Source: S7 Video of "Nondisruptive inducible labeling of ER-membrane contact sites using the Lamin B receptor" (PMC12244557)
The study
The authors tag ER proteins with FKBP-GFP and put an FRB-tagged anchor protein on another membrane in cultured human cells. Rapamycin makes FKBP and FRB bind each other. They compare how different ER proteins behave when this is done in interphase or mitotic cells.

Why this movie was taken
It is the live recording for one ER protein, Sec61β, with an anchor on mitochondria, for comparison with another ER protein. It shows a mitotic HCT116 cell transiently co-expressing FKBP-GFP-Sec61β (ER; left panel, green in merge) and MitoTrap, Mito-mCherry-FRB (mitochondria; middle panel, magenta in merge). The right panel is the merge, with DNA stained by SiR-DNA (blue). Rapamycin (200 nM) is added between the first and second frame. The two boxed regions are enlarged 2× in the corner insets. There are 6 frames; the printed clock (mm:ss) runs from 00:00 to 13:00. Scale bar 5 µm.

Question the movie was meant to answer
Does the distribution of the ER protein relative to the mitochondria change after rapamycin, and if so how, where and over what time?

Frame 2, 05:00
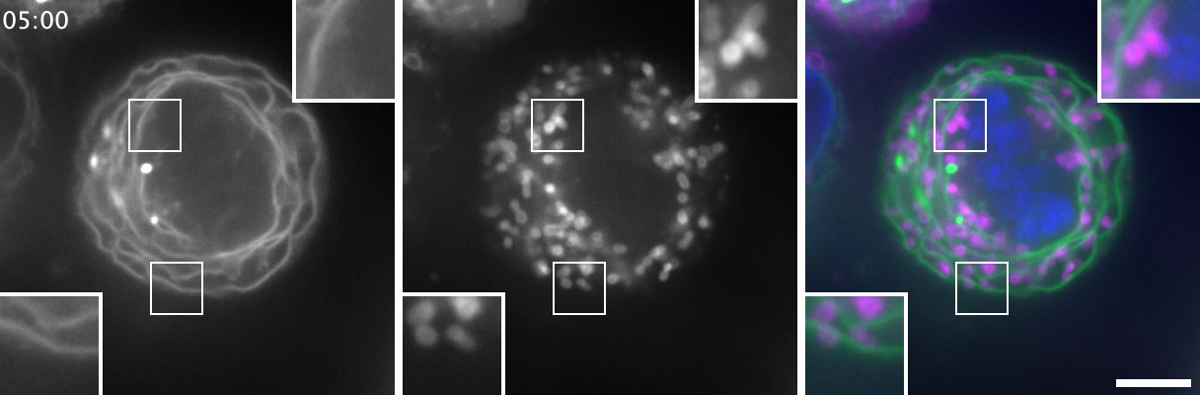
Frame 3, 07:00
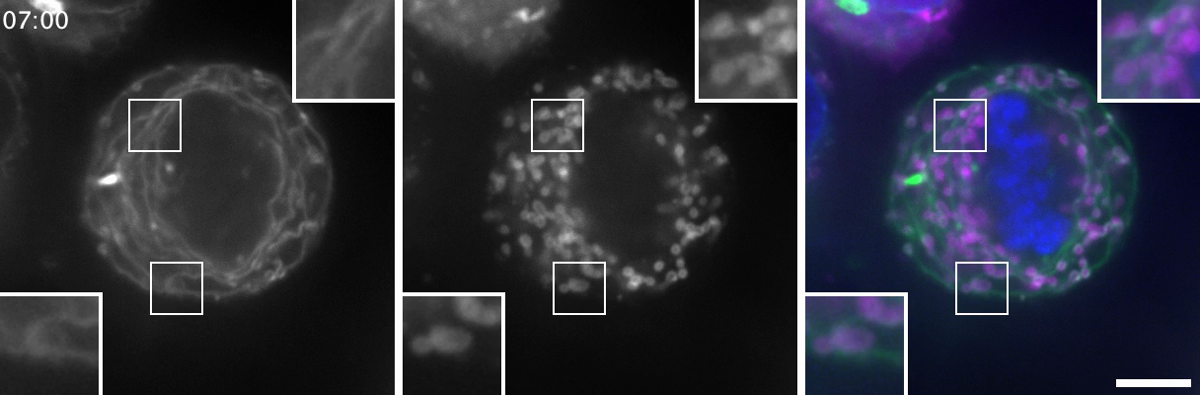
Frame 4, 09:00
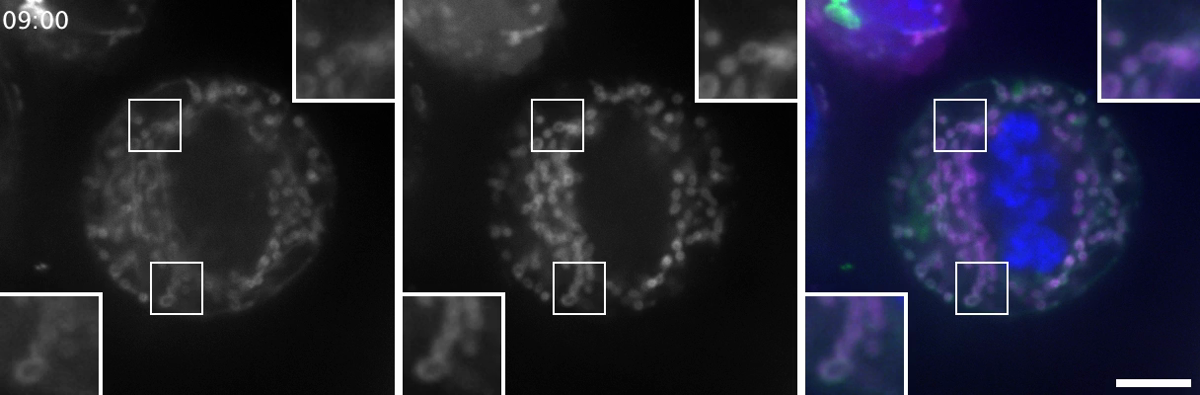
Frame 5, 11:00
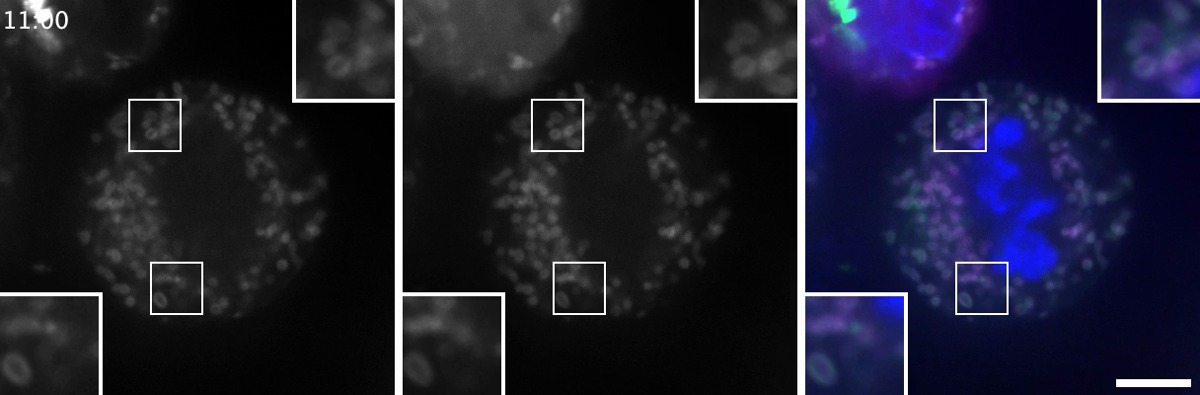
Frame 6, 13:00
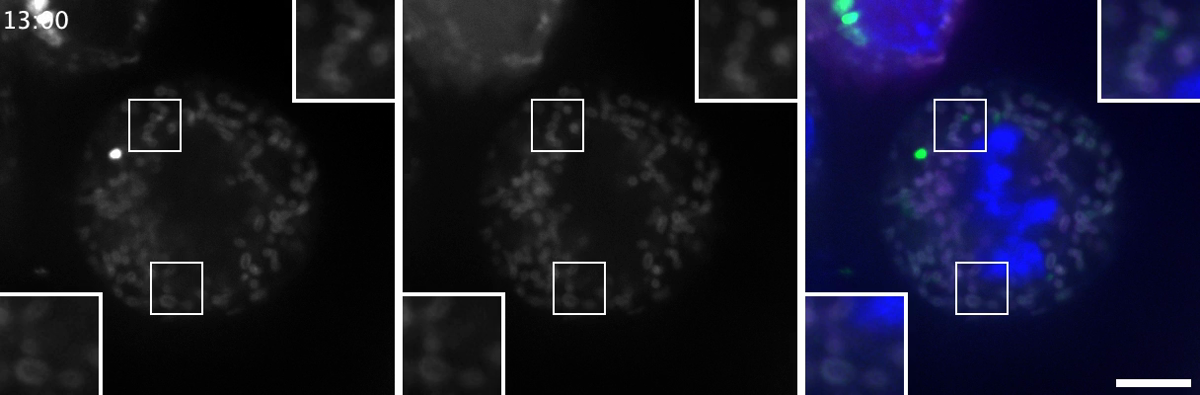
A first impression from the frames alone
Extensive ER cisternae give way to separate mitochondrial coats with no visible connecting network: where does the membrane go?. Seen: several layers of long Sec61β cisternae in frames 1-2 are replaced by discrete rings matching MitoTrap in frames 5-6, with no resolvable strands between most rings. Inference: either the ER itself wraps and perhaps fragments around single mitochondria, or Sec61β is drained from ER that remains in place unseen. Transfer of the tail-anchored protein into the mitochondrial outer membrane is a remote third option. Single thin coats may not hold all the original membrane. Fading could hide connecting tubules.

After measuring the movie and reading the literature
ER label moves from sheets onto mitochondria
In the one cell filmed, a fluorescent ER protein leaves its long membrane layers between about 5 and 11 minutes on the clock and coats individual mitochondria, which the paper already describes as ER wrapping; the movie cannot show whether the membrane itself moved or broke up.

In the single live cell available (1 of 1), the ER protein Sec61β begins in long nested cisternae and ends on mitochondria. That observation is real. The fine-scale GFP/MitoTrap match rises from r -0.08 and -0.13 through 0.35 at 07:00 to 0.79-0.86 later, with shifted controls near zero. Cisternae and first coats coexist at 07:00, and a faint outer cisterna is left at 09:00.

The decisive tests for the reader's question, a second ER marker, EM and bleaching between coats, cannot be run here. Fading is about five-fold and shared with the neighbour. It cannot create the match, but it limits absence: by my estimate a cisterna with under 10-20% of its label, or a thin tubule, would be missed, and whole-image statistics hardly notice 30% added ER. 'No visible network' holds; 'no network' does not follow. A comparison of outline lengths gives no sign that coats are too small to hold the membrane, but it is rough.

How complete are the coats? GFP exceeds half its maximum around a median 0.81 and 0.78 of the perimeter in frames 5-6, against 0.38 before and about 0.44 for LBR in S6. Yet only 5 of 18 and 4 of 14 mitochondria reach 90%, and a looser threshold does not separate Sec61β from LBR. The paper's own plot gives a Sec61β mean near 0.45, with values from 0 to 1. 'Extended, often partial coat' is the fair description.

Two precedents point opposite ways. The same hook pulled to the plasma membrane in mitotic HCT116 cells took KDEL and calnexin with it, and EM showed ER there. But IP3R3 tied to mitochondria left a luminal marker unchanged, and LBR can leave the ER while Sec61β keeps its network. I favour membrane wrapping, at 65%, because the hook is the same and the coats are wider than LBR's; protein draining gets about 27%. True fragmentation is possible but unsupported: my length measure showed no lasting break-up, though it is confounded by touching coats.

The source already says that Sec61β 'completely surrounded each mitochondrion', suggesting wrapping, and cites this video. Fig 3A shows it in 2 of 2 displayed rapamycin cells and 0 of 2 controls. Only membrane fate and continuity remain open. The finding is therefore mainly a restatement with a reasonable, untested question attached.

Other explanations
1. Protein drained into (possibly enlarged) contacts while much of the ER stays in place, unlabelled: about 27%. For: LBR does so in S6 and S3; IP3R3 tied to mitochondria surrounded them tightly while luminal ER-CFP was unchanged (PMC9646835); emptied cisternae are invisible here; coverage is often partial. Against: coats wider than LBR; this hook moved other ER proteins with the plasma-membrane anchor. A mixture with wrapping is possible.
2. ER truly fragmented into separate wraps: about 5%. For: discrete coats. Against: no continuity test; thin links below the limit; my component-length measure did not show lasting fragmentation (220 px frame 2, 91 frame 3, 254 frame 5), though touching coats confound it.
3. Fading, focus or cross-talk: about 2%. For: strong fading, 2-5 min sampling, single plane. Against: r rises from below 0 to 0.85 and MitoTrap in frames 1-2 is not seen in GFP; fixed cells agree.
4. Sec61β inserted into the mitochondrial outer membrane: about 1%. For: matching rings at this resolution. Against: not needed, and coats are absent without rapamycin in the 2 displayed control cells.

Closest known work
Nearest: PMC12244557 (the source, opened): same experiment and same movie, already described as wrapping. Left over: only the untested question of membrane fate and continuity.
PMC9066052 (opened at passages): same hook, mitotic HCT116 and rapamycin; plasma-membrane anchor instead of mitochondria; KDEL, calnexin and SBF-SEM show ER membrane moves; median time to maximum clearance 15 min.
PMC9646835 (opened at passages): rapamycin links IP3R3 to the mitochondrial outer membrane; luminal ER marker unchanged; different ER protein, HEK cells.
Ref 22 of the source (not found or opened): quoted there as ER coverage of mitochondria rising from about 10% to 30-90%.

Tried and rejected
ER-pattern mixing to set a detection limit: insensitive. Outer-rim ray peaks: 74-92 of 101 rays had a peak in every frame because coats are counted too, so no loss was shown by this test. Skeleton component length: 220 px (frame 2), 91 (frame 3), 254 (frame 5); no lasting fragmentation, confounded by touching coats. GFP ridge length rose rather than fell (1,164 px in frame 2, 1,621 in frame 6), for the same reason. Loose-threshold coverage did not separate Sec61β from LBR. Otsu mitochondria mask failed in frame 6, and box correlation gave a wrong panel offset; 403 px was the best of five offsets in a check.

